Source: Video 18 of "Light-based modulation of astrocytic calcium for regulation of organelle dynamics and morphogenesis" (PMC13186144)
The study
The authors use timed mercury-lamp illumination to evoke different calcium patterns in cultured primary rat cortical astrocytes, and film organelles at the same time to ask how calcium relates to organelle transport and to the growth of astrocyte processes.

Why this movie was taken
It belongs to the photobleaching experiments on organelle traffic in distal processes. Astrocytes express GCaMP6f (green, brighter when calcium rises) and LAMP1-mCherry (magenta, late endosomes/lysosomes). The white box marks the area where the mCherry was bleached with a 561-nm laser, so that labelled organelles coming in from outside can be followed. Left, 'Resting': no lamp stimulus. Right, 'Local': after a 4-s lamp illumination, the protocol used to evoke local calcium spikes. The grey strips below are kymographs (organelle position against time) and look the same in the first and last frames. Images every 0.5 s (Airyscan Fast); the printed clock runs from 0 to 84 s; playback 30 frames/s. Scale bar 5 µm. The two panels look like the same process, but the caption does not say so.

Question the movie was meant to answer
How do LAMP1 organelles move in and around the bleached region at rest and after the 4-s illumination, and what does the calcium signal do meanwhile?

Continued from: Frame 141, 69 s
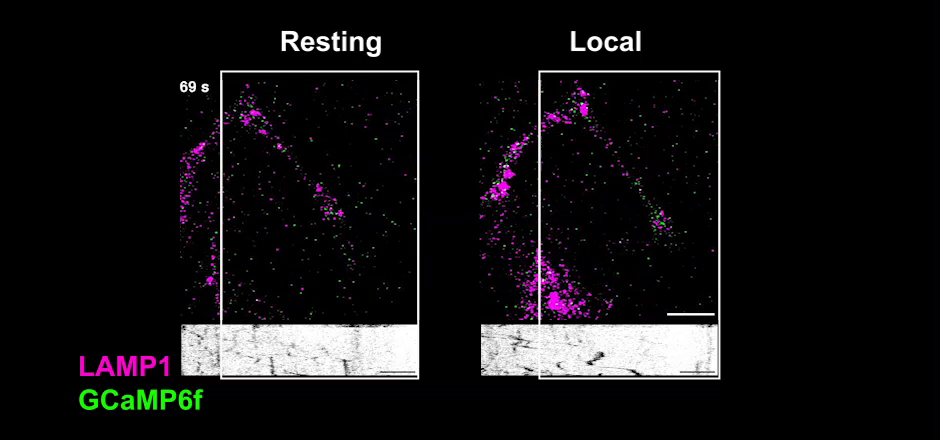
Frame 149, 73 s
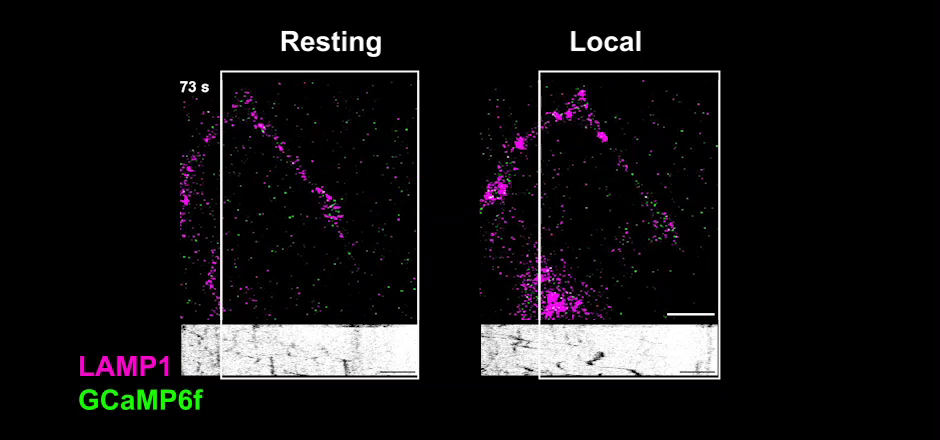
The Local process now carries a bright LAMP1 organelle outward past the bend, the clearest entry so far into the dark shaft. A compact cluster leaves the bend around 70 to 71 s and advances steadily toward the fork, covering roughly 3.5 to 4 µm by 73 s. Its speed, near 1 µm/s and fastest around 71 to 72 s, fits a motor-driven run, perhaps by kinesin if microtubule plus ends face the tip. It is probably the organelle that came to the bend at 45 s after crossing the border, but clusters merged at the bend in between, so it may still be an unbleached resident. Other organelles stay at the bend.

The limb cluster that emerged by 69 s runs about 3 µm toward the border by 71 to 72 s, then stalls about 2 µm short of it, while the main clump remains behind.

GCaMP6f lingers weakly along the Local shaft at 70 s and is sparse by 71 s, so this run begins as calcium falls. A short flash then lights the bend for a single image at 72.5 s, with weaker signal in the limb, and the organelle in the shaft keeps going. A brief rise nearby therefore does not stop transport already under way.

At rest, LAMP1 lines the shaft more continuously by 73 s; one cluster edges about 1 µm outward from just past the bend. Calcium stays low.

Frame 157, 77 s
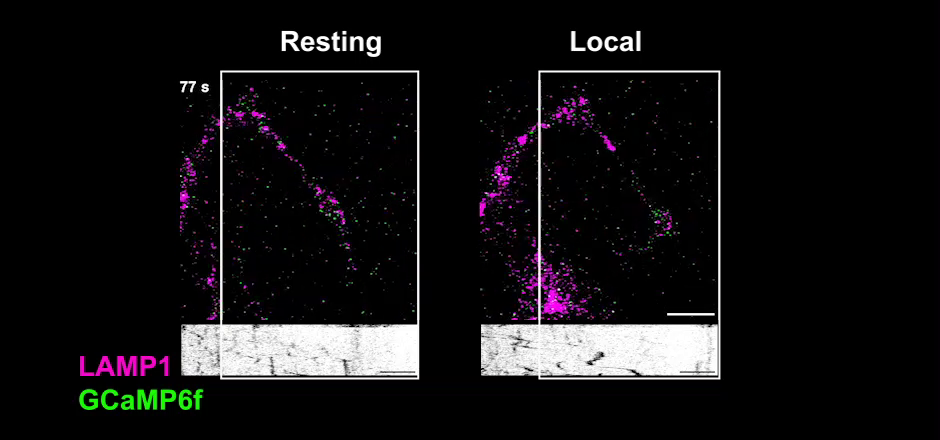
The Local process slows its outward LAMP1 delivery in the shaft while its limb sends organelles both ways. The cluster beyond the bend steps about 1 µm toward the fork by 75 s, then nearly stalls, averaging only about 0.3 µm/s over the interval. By 77 s it has lengthened along the shaft to nearly 2 µm, which could be one organelle being pulled into a tubule or two organelles starting to part.

The main limb clump no longer holds. Some of its signal shifts about 2 µm proximally by 74 to 75 s, and by 77 s another part lies nearly 2 µm closer to the border, as expected if opposing motors draw organelles from a shared pool. The stalled cluster near the border edges outward by less than 0.5 µm.

GCaMP6f shows only scattered specks at the Local fork, so stopping, stepping and reversing all occur here without a clear calcium spike.

The resting process gives a small, brief calcium rise at 76.5 s, strongest in the distal swelling with weaker signal along the shaft and bend, and is back near its starting level by 77 s. It is well below the event at 3.5 to 4.5 s. Resting LAMP1 just past the bend creeps slowly outward without a clear run.

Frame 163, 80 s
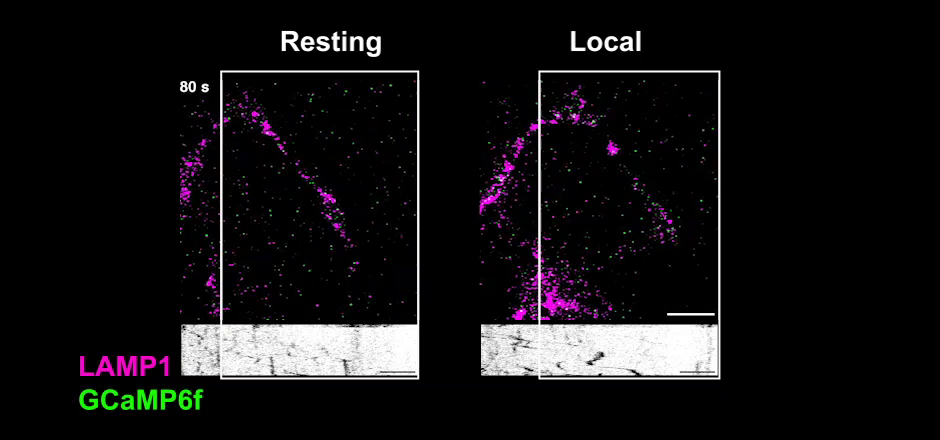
The Local limb now brings a LAMP1 organelle up to the box border. The cluster stalled about 2 µm short holds until 78 s, runs roughly 1.7 µm by 79 s, then stops just outside. That is about 1 to 2 µm/s, as expected of a motor-driven run. By 79 to 80 s a second cluster lies near the vacated position; it may be resupply from the main clump or a part left behind. Clear entry is not yet shown.

The organelle beyond the bend stays put, apart from at most 0.5 µm of creep. It becomes compact within half a second, lengthens briefly again and never separates, which weakens my suggestion that two organelles were parting. One paused, deformable organelle, perhaps held by opposing motors or a tether, fits better.

GCaMP6f rises only weakly in the Local bend at 78 to 79 s and in the limb at 79 s, barely above its scatter and without reaching the fork. The run coincides with this faint signal, so it is not a clean case of transport at low calcium, but no full event accompanies it. At rest, LAMP1 strengthens just past the bend and again at the swelling's near edge, but no run can be traced, and calcium stays low.

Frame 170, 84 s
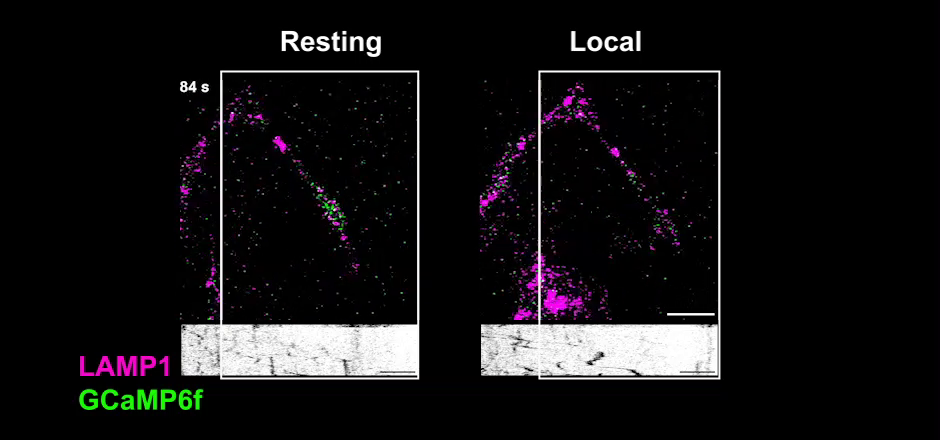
The resting process fires its second full calcium event, again without the lamp. GCaMP6f rises abruptly over about 5 µm of the distal swelling at 84 s, so far sparing bend and limb. The swelling also led the event at 3.5 s, so it is probably a preferred site for spontaneous firing, and not every Local event need come from the lamp, though the Local process fired more often.

At rest, a compact LAMP1 organelle just past the bend moves outward 2 to 3 µm, near 0.5 µm/s. It moves before the spike, so calcium there did not start it.

In the Local process, the organelle waiting at the border enters by 81 s and probably joins the bend group by 84 s, covering about 4 µm at 1 µm/s without a calcium spike. The organelle behind it holds about 2 µm short, where its predecessor stalled, suggesting a pause site. The shaft organelle steps about 0.5 µm and stops. Transport thus proceeds in both conditions, with no consistent timing to calcium spikes; one pair cannot exclude subtler effects.

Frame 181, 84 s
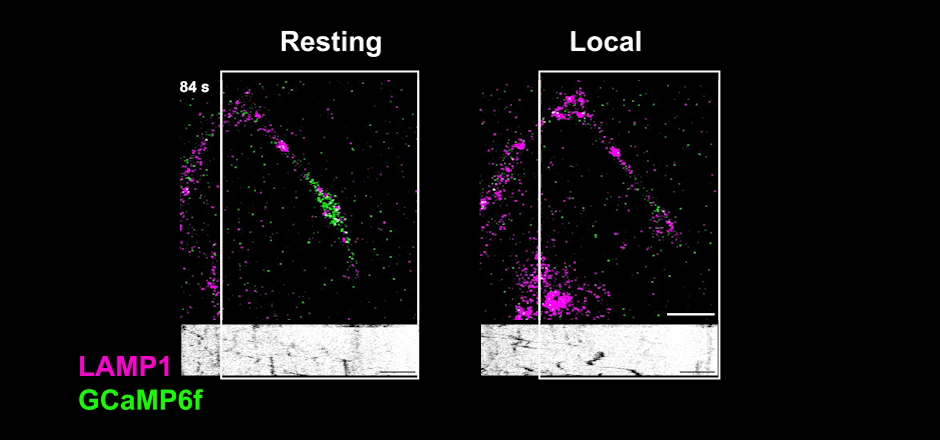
The resting process is still building its calcium event in the movie's last new image, at most about half a second later. GCaMP6f becomes denser over the distal swelling and reaches slightly farther into the adjoining shaft, over roughly 7 to 8 µm, with sparse signal toward the tip; bend and limb stay low. Calcium probably rises within the swelling and spreads only a short way from it, but whether release or entry feeds it is unknown. The picture then repeats unchanged, so the persisting signal says nothing about how long calcium stays high.

The Local process shows only scattered GCaMP6f at its fork. LAMP1 at its bend redistributes: signal bridging to the border thins while a compact cluster stands out on the near side of the bend. The organelle that entered may therefore have stopped short of the bend's apex, though one image cannot identify it. The shaft organelle and the waiting limb organelle hold their places. At rest, the organelle past the bend moves too little to separate from flicker, so the spike has no visible immediate effect on it.

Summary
The astrocyte process carries LAMP1 late endosomes/lysosomes in runs, pauses and reversals, mostly at 0.5 to 2 µm/s, as expected of opposing motors on microtubules, while both recordings fire brief calcium rises. Bleaching just before 5 s dims distal LAMP1 by roughly 80% in both panels but spares much of the bend, so residents and arrivals are only partly separated.

The Local process fires five larger calcium events: 2.5-3.5 s (limb, bend, then fork), 7.5-10.5 s (fork, then limb and bend), 12-13.5 s (fork, shaft), 41.5-44 s (fork to bend, about 15 µm) and 67-69 s (limb, bend, then fork). The limb also fires alone at 26 and 54 s. The resting process fires at 3.5-4.5 s (swelling, then shaft and bend), weakly at 76.5 s, and again from 84 s. Store release is plausible: the study's IP3-receptor movie is captioned as losing lamp-evoked signals without these receptors. This movie cannot exclude entry.

Local organelles enter the bleached area at 27-30, 40-42 and 80-81 s; one reaches the bend at 45 s, and a bright one passes it at 70-73 s. At rest, organelles run out from the bend and back (12.5-19 s), cross the bleached shaft to the swelling (by 54 s), and return proximally from border and swelling (40-46 and 61-69 s).

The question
The movie answers partly. LAMP1 organelles move in both directions in both panels. Entries across the border are easier to follow in the Local process; at rest the clearest movements inside the box start from the bend or shaft, so their origin outside is unproven. Most of the bleached shaft stays unfilled in both.

Calcium fires repeatedly in the Local process, but the resting process also fires, so it is not a calcium-free control. The entry at 27-30 s and a limb run at 68.5 s follow limb calcium by 1 to 3 s, but the entry at 40-42 s began before its spike, and resting runs at 12-19, 40-46 and 47-54 s need no spike. In other cultured astrocytes, raising calcium with ATP reduced late endosome/lysosome mobility (PMC3423045); no general arrest is seen here. Causation and a difference in transport rate remain unproven from one pair.

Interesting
1. Calcium events start at preferred sites and can travel either way. The Local fork leads near 7.5 and 41.5 s and recovers last at 43-45 and 69 s; the limb leads at 2.5 and 67 s; the resting swelling leads at 3.5 and 84 s. Such sites may concentrate release or entry. Confidence: moderate. Test: image endoplasmic reticulum calcium and GCaMP6f faster, with IP3-receptor block or external calcium removed.

2. Organelles seem to stop at particular places. Local clusters halt about 2 µm before the border at 25-28, 74-78 and 81-84 s; others gather at the bend. Microtubule ends, crossings or membrane contacts could hold them. Confidence: moderate for the sites, low for the cause. Test: co-image microtubules and endoplasmic reticulum, and map pauses over many organelles.

3. Large Local events slow from every 4-5 s early to intervals of about 25-30 s, with limb-only events between them. Store refilling or a fading lamp effect could explain this, but spontaneous firing at rest means some events may be unrelated to the lamp. Confidence: moderate for the pattern, low for the cause. Test: record longer with sham controls, repeat illumination, and slow refilling with a SERCA inhibitor.

